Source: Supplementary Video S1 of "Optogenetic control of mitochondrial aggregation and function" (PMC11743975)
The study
The authors build a two-part blue-light system in cultured COS-7 cells. CIBN is placed on mitochondria through Tom20, and its light-sensitive partner CRY2clust, tagged with mCherry, is expressed in the cytosol. They test what light does to mitochondria and cell function.

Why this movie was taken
According to the text, Video S1 shows the control condition, cells transfected with Tom20-CIBN-GFP only, without CRY2clust. Green is Tom20-CIBN-GFP, which labels mitochondria. Live confocal imaging, 100x oil objective, 37 °C. The 488 nm laser both images GFP and delivers the blue light, at 10 s intervals; the text describes 60 min of illumination. The real time per movie frame is not given, and no clock or scale bar is visible in the two frames seen. Single panel.

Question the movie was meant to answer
Does the arrangement or shape of GFP-labelled mitochondria change, or stay the same, during repeated blue-light illumination in cells expressing only the mitochondrial component?

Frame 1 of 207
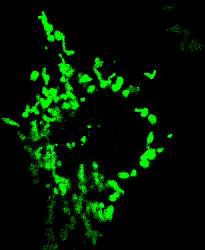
This COS-7 cell carries Tom20-CIBN-GFP on its outer mitochondrial membranes: Tom20 supplies the anchor, CIBN faces the cytosol as a docking site, and GFP reports where the organelles lie. In cells generally, mitochondria divide through Drp1, fuse through mitofusins and OPA1, and travel along microtubules, so their network is constantly remodelled. CIBN does not sense light; in the full system, blue light excites CRY2clust, which binds CIBN and self-associates, and so could tether neighbouring mitochondria. That partner is absent here, so the experiment asks whether repeated 488 nm light, or the anchor itself, rearranges mitochondria.

At the start, the mitochondria crowd around a large, mostly label-free oval, probably the nucleus, with a dense population on one side and a sparse single row along the other. Most are short rods or rounded bodies, some strung like beads and a few joined by thin tubules, so the network is already rather fragmented. Several also sit in clumps, though strong signal may merge close neighbours. Anchor overexpression could contribute to both features, but one frame cannot show that. The fainter, grainy mitochondria probably lie out of focus. This pre-existing rounding and clumping is the baseline against which any light effect must be judged.

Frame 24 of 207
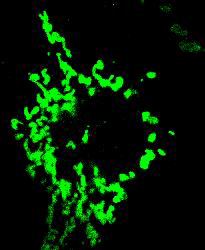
The mitochondria keep remodelling one by one while the population holds its layout: the dense side, the single row along the nuclear edge and the chain leading away from them all persist. An isolated V-shaped mitochondrion beyond that row contracts into an oval, and the rod at the outer edge of the dense side later shortens and shifts inward. A thin tubule now bridges a rounded mitochondrion and the main group, and a small body over the nuclear region closes up on its larger neighbour. These are probably ordinary shape changes and short-range transport; contact alone does not prove fusion.

The dense side looks fuller mainly because its grainy mitochondria become brighter and sharper, and faint ones outside the main group sharpen too, so a focus change is likelier than gathering. Without CRY2clust to crosslink CIBN, this early illumination has produced no clear cell-wide clustering, although the isolated rounding needs watching.

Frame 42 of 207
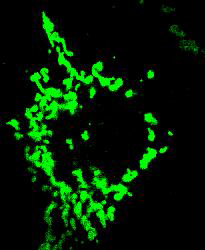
The mitochondria keep dividing up, shortening and making new contacts locally, without being drawn together. Below the nuclear region, two end-to-end segments briefly align as one long rod, which then gives way to a shorter body separated from the material beneath it. A small round piece parts from its upper end and soon rejoins. That sequence suits Drp1-type fission followed by renewed contact or fusion, although a segment tilting out of focus could look similar.

Rounding is no longer confined to one organelle: the body over the nucleus quickly retracts its tail and stays compact, and the isolated oval becomes rounder. Yet a thick mitochondrion along the sparse nuclear edge becomes narrower and more rod-like, so shape changes run both ways. Mild light stress might contribute, but ordinary dynamics could suffice. The nuclear clearing, sparse row and outlying chain persist, arguing against cell-wide clustering without CRY2clust.

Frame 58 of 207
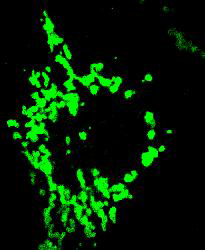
The mitochondria keep breaking and remaking local connections, with no net gathering. On the dense side, the thin tubule that had tied a rounded mitochondrion to the main group disappears and stays absent, leaving its former partner separate with a fine process pointing outward. Over the nuclear region, a paired body resolves into two pieces that remain apart. Both suit Drp1-type fission, though the tubule may simply have retracted or left focus. The outlying chain also opens a gap, isolating a short rod, while its inner end touches the group along the nuclear edge.

Shapes still change in both directions: a rod beside that group rounds up, whereas one below the nucleus becomes longer and narrower. The thick mitochondrion in the sparse row swells at one end again, so its earlier narrowing was temporary. With spacing and nuclear clearing largely preserved, light exposure without CRY2clust still produces no cell-wide clustering; a small stress contribution to rounding remains possible.

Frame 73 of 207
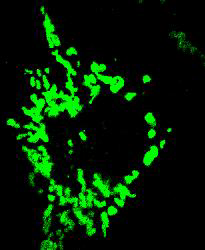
The mitochondria undo recent contacts and change shape individually, still without gathering. The link between the outlying chain and the group along the nuclear edge thins and breaks into small remnants, leaving a lasting gap; the contact noted earlier was therefore temporary, although fission and simple detachment look alike here. The isolated short rod beside the chain puts out a fine tail, withdraws it and ends as a compact body, while a rod below the nucleus also rounds up.

In contrast, a rounded mitochondrion in the nuclear-edge group holds a short spur for several frames, then shoots it out as a tapering process into the nuclear clearing at the very end. In other COS-7 work such tubules protrude spontaneously, kinesin pulling can produce them, and most retract rather than break off (PMC10998583), so motor pulling is plausible here. Its neighbour curls from a hook into a ring that persists. Ring shapes can accompany oxidative stress or loss of membrane potential, but one ring is weak evidence for light damage. The sparse row and nuclear clearing remain, so local remodelling continues without CRY2clust-driven clustering.

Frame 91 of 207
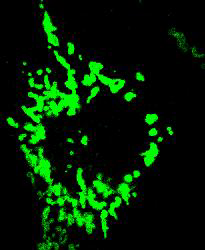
The mitochondria keep exchanging partners locally while the population stays spread out. Beside the sparse row, a small rod breaks into pieces; one remains near the row while another appears to join the outlying dot, forming a two-lobed body. At the lower nuclear edge, a joined pair separates into two round mitochondria late in the interval, as expected of Drp1-type fission. Nearby, a rounded body meets a curved neighbour and both become one irregular rod, while short segments below the nucleus link into a lasting bent tubule. These joins suit fusion, but outer-membrane Tom20-CIBN-GFP cannot distinguish it from close contact.

The mitochondrion with the tapering process separates from its group yet keeps the process throughout, its tip holding nearly the same reach into the clearing. A sustained pull or an anchored tip could hold it out, though nothing here reports either. The ring persists and small bodies over the nucleus look hollow, consistent with outer-membrane labelling around an unlabelled interior; swelling remains possible. With fission-like and fusion-like changes both continuing, light without CRY2clust still produces no cell-wide clustering or one-way fragmentation.

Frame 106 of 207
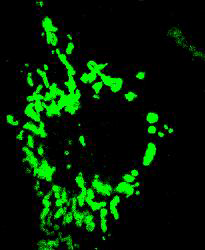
The mitochondria now mostly pull in their tips and shed small end pieces, while the population keeps its spacing. The mitochondrion with the tapering process first stretches it to a fine point in the nuclear clearing, then shortens and curls it, ending as a compact body beside a small fragment. A rod below the nucleus likewise loses its tail, leaving specks beyond its new end. Both suit fission near the tip, which in other COS-7 work can precede removal of damaged ends, but a thin neck out of focus would look similar.

In the sparse row, an irregular mitochondrion withdraws its spur and smooths into a rod, and the nearby two-lobed body separates into two dots, so that earlier join was probably contact. The ring noted before has largely filled in, weakening it as a sign of light damage, though a new loop opens nearby. Retraction and rounding lean toward compaction here, perhaps from mild stress, but without CRY2clust nothing gathers cell-wide.

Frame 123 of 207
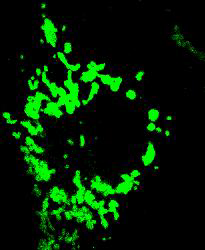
The mitochondria swing back from retraction to extension and reconnection, weakening the trend toward compaction. The compact body in the nuclear clearing and its small fragment become one again early on, forming a long tail that persists and bends toward the dense group. Microtubule-based pulling could stretch it; the rejoining suits fusion, but the earlier "fission" may have been only a thin neck out of focus.

The most lasting joining is at the lower nuclear edge: the round pair settles onto the body beneath it, and this group bridges to its neighbour, making a nearly continuous band. That is local consolidation, by fusion or close contact.

Meanwhile, the long tubule entering the dense side grows a side branch, then parts from the mass just below it, leaving a hooked end, as Drp1-type fission would; the remaining stub later stretches back almost to contact. A short rod at the outer dense edge meets a small neighbour, curls briefly into a ring and reopens, so rings here can be transient. The isolated oval rounds but has elongated again by this frame, so rounding is reversible too. The row and clearing hold: without CRY2clust, there is no cell-wide clustering.

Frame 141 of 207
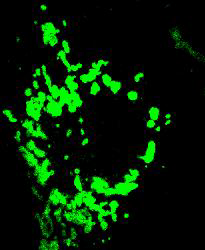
The mitochondria now divide and join side by side, with breaks easiest to see near the dense group and over the nucleus. The long tail in the nuclear clearing pinches off early and its parent body rounds up. The fragment then moves to the neighbouring dense group, touches it, and can no longer be told apart from it. This resembles the tail-autotomy fission described in COS-7 cells (PMC10998583), followed by docking or fusion, though Tom20-CIBN-GFP marks only outer membranes and cannot prove content mixing. The small rod over the nuclear region narrows at its waist before its halves separate, the stub below the hooked tubule regains contact and pulls back, and late on a thin neck between two bodies at the upper nuclear edge opens into a gap.

Joining opposes this. At the lower nuclear edge the bridge thickens and the bodies now form one broad band, and in the sparse row two round bodies touch, part and close up again just before this frame. Ordinary turnover could produce both, with mild light stress possible. Neighbours therefore consolidate locally, but the sparse row and nuclear clearing persist, so light without CRY2clust still causes no cell-wide clustering.

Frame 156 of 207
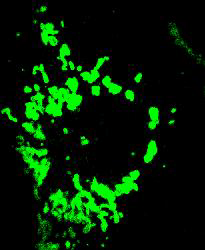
The mitochondria swing back toward joining, partly balancing the earlier divisions. Below the nucleus, a small round body docks onto the tip of a rod and the two stay together as one longer rod, the most fusion-like sequence here. In the sparse row, the two round bodies already in contact knit into one waisted body. The halves of the small rod over the nuclear region, apart for only a few frames, move back together and stay paired, so that division led to no lasting parting. At the lower nuclear edge, the broad band reaches down to a looped group beneath it and stays connected, enlarging the local mass. Mitofusin-driven outer-membrane fusion is plausible for these joins, but Tom20-CIBN-GFP cannot tell it from close contact.

Division-like changes continue alongside. The thick sparse-row rod quickly loses its side spur, leaving a faint speck in the nuclear clearing that persists, probably a shed tip. The long tubule separates from the dense group, and the outer pair beside the row drifts apart.

Consolidation is now clear in one region, yet the row and clearing survive. CRY2clust tethering is excluded here, so turnover, crowding or the anchor itself must account for it.

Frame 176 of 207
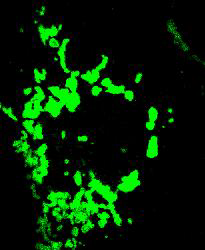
The mitochondria keep both sides of their turnover running, with elongation the most striking change. The rounded body in the outlying chain draws out within a few frames into a long, thin rod that persists and bends toward the nucleus; microtubule-based pulling is plausible. Late on, small bodies near its lower end join the dense perinuclear group, the lobed pair over the nuclear region merges into a smooth short rod, and at the upper nuclear edge a round mitochondrion that had stood alone since the start docks onto its neighbour. All suit fusion, though Tom20-CIBN-GFP still reports only outer membranes.

Separation continues elsewhere. The broad band at the lower nuclear edge narrows to a thin neck between two thick blocks, so its consolidation is partly reversible. A rod there loses its connection to the mass beneath and shortens into an oval; nearby, a small end piece detaches early and stays apart. Both suit Drp1-type fission. The arched mitochondrion outside the dense side folds into a compact, branched body.

The sparse row's waisted pair stays joined and the nuclear clearing remains, so late illumination without CRY2clust causes local joining but neither cell-wide clustering nor progressive fragmentation.

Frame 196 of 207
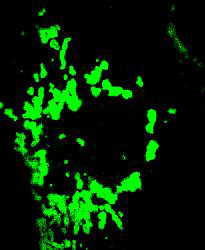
The mitochondria lean toward separation here, but each break is local and some reverse. Outside the dense side, the branched body opens into an arch and then resolves into two pieces that stay apart, the clearest fission-like sequence of this interval. The small bodies I described as joining the dense perinuclear group detach again, so that was probably contact rather than fusion. A loop within the dense group first widens, then opens into a fork. Below it, a mitochondrion lengthens a tail whose end appears to pinch off and then reconnects, although a thin neck leaving focus would look the same.

Joining also continues: beside the sparse row, two dots quickly become one body that persists. At the upper nuclear edge, an arm retracts and rounds up, while small bodies over the nuclear region mainly turn.

With the sparse row and nuclear clearing intact near the end, Tom20-CIBN-GFP plus light, without CRY2clust, still drives no cell-wide clustering; mild phototoxicity cannot be excluded without an unilluminated cell.

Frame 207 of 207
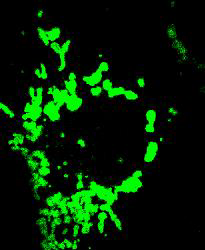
The mitochondria end the recording still making and breaking local connections, now leaning back toward joining. In the outlying chain, the oval docks early onto the long rod, and the two persist as a Y. At the outer dense side, a round body joins the main group as a side arm, and two pieces farther out align into one longer rod. These suit mitofusin-driven fusion, although outer-membrane Tom20-CIBN-GFP also merges close neighbours.

The fastest change is in the sparse row: the thick rod pushes out a pointed spur late on, then loses it, leaving a speck where the tip had reached. Motor pulling followed by Drp1-type tip fission is plausible, though a thinned neck could hide a remaining link.

The waisted pair, sparse row and nuclear clearing survive to the last frame. In this cell, repeated light plus the CIBN anchor, without CRY2clust, does not drive cell-wide gathering or one-way fragmentation. Shapes do change continually, and subtle light stress remains untested.

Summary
Tom20 anchors CIBN-GFP in the outer mitochondrial membrane. Blue light acts on CRY2clust, which is absent here, so the anchor should have no light-driven partner to crosslink it. Real time is uncertain: 207 frames at 10 s would span about 34 min, not the 60 min described.

At frame 1 the mitochondria are already short, beaded and partly clumped around a probable nucleus, dense on one side and in a sparse row on the other. The isolated V-shaped mitochondrion rounds up by frame 24 but later elongates and rounds again, so rounding is reversible. Connections form and break locally: links open by frames 58–73, and tips retract around 106. From about 107 the bodies at the lower nuclear edge join into a band, even as other breaks appear around 141; separate objects are most numerous at 141–156 (about 40) and fewest near the end (about 31). A waisted pair in the row lasts from 140 to 207, a lone round body docks at the upper nuclear edge at 174, and a Y-shaped junction forms late. Drp1-type fission, mitofusin-driven fusion and microtubule transport are plausible causes, but none was tested. GFP signal roughly doubles below the nucleus while the sparse row stays steady, which suits mitochondria entering the focal plane better than a global rise in GFP.

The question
The movie answers this partly. Cell-wide arrangement stays largely the same: the nuclear clearing keeps its width, the sparse row and dense side are recognisable throughout, and the mitochondria become no less spread out. Individual shapes change through rounding, elongation, separation and joining, without a steady move toward fragmentation. Neighbours do consolidate at the lower nuclear edge after about frame 107, and more modestly at the upper edge, so "no local clustering" would be too strong.

This supports the control's purpose, with one limit. In the paper's two-colour movie, presumably with CRY2clust, the red protein moves onto mitochondria within about 25 frames, yet spread and object number change little by frame 207; obvious clumping comes much later in its 1,096 frames. If the frame intervals match, this control is too short to exclude slow clustering. It is also one cell in one focal plane, already fragmented at the start, without an unilluminated comparison.

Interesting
First, mitochondria at the lower nuclear edge end as two thick blocks joined by a neck and linked to bodies beneath. This could be fusion, crowding, or weak GFP–GFP contacts: GFP forms low-affinity dimers, more so on membranes (PMC6471090). The consolidation is clear; its cause is not. Compare GFP carrying the monomerising A206K change at matched expression, with a photoactivatable matrix marker to test content mixing.

Second, tips repeatedly taper and leave small pieces, as in frames 106, 141 and 207, though some rejoin. In COS-7 cells thin tails usually retract, but some break off, and pulled-off pieces can lack matrix or mitochondrial DNA and recruit Parkin (PMC10998583). I am moderately sure of the pattern and unsure of its function. Image a matrix marker beside the outer-membrane label, with Drp1 and Parkin, in fast z-stacks.

Third, the sparse row holds its place while its members change shape. Those mitochondria could be tethered to ER or cytoskeleton, or simply confined in little space. Its persistence is clear; tethering is a guess. Image ER, microtubules and vimentin together, then depolymerise microtubules.

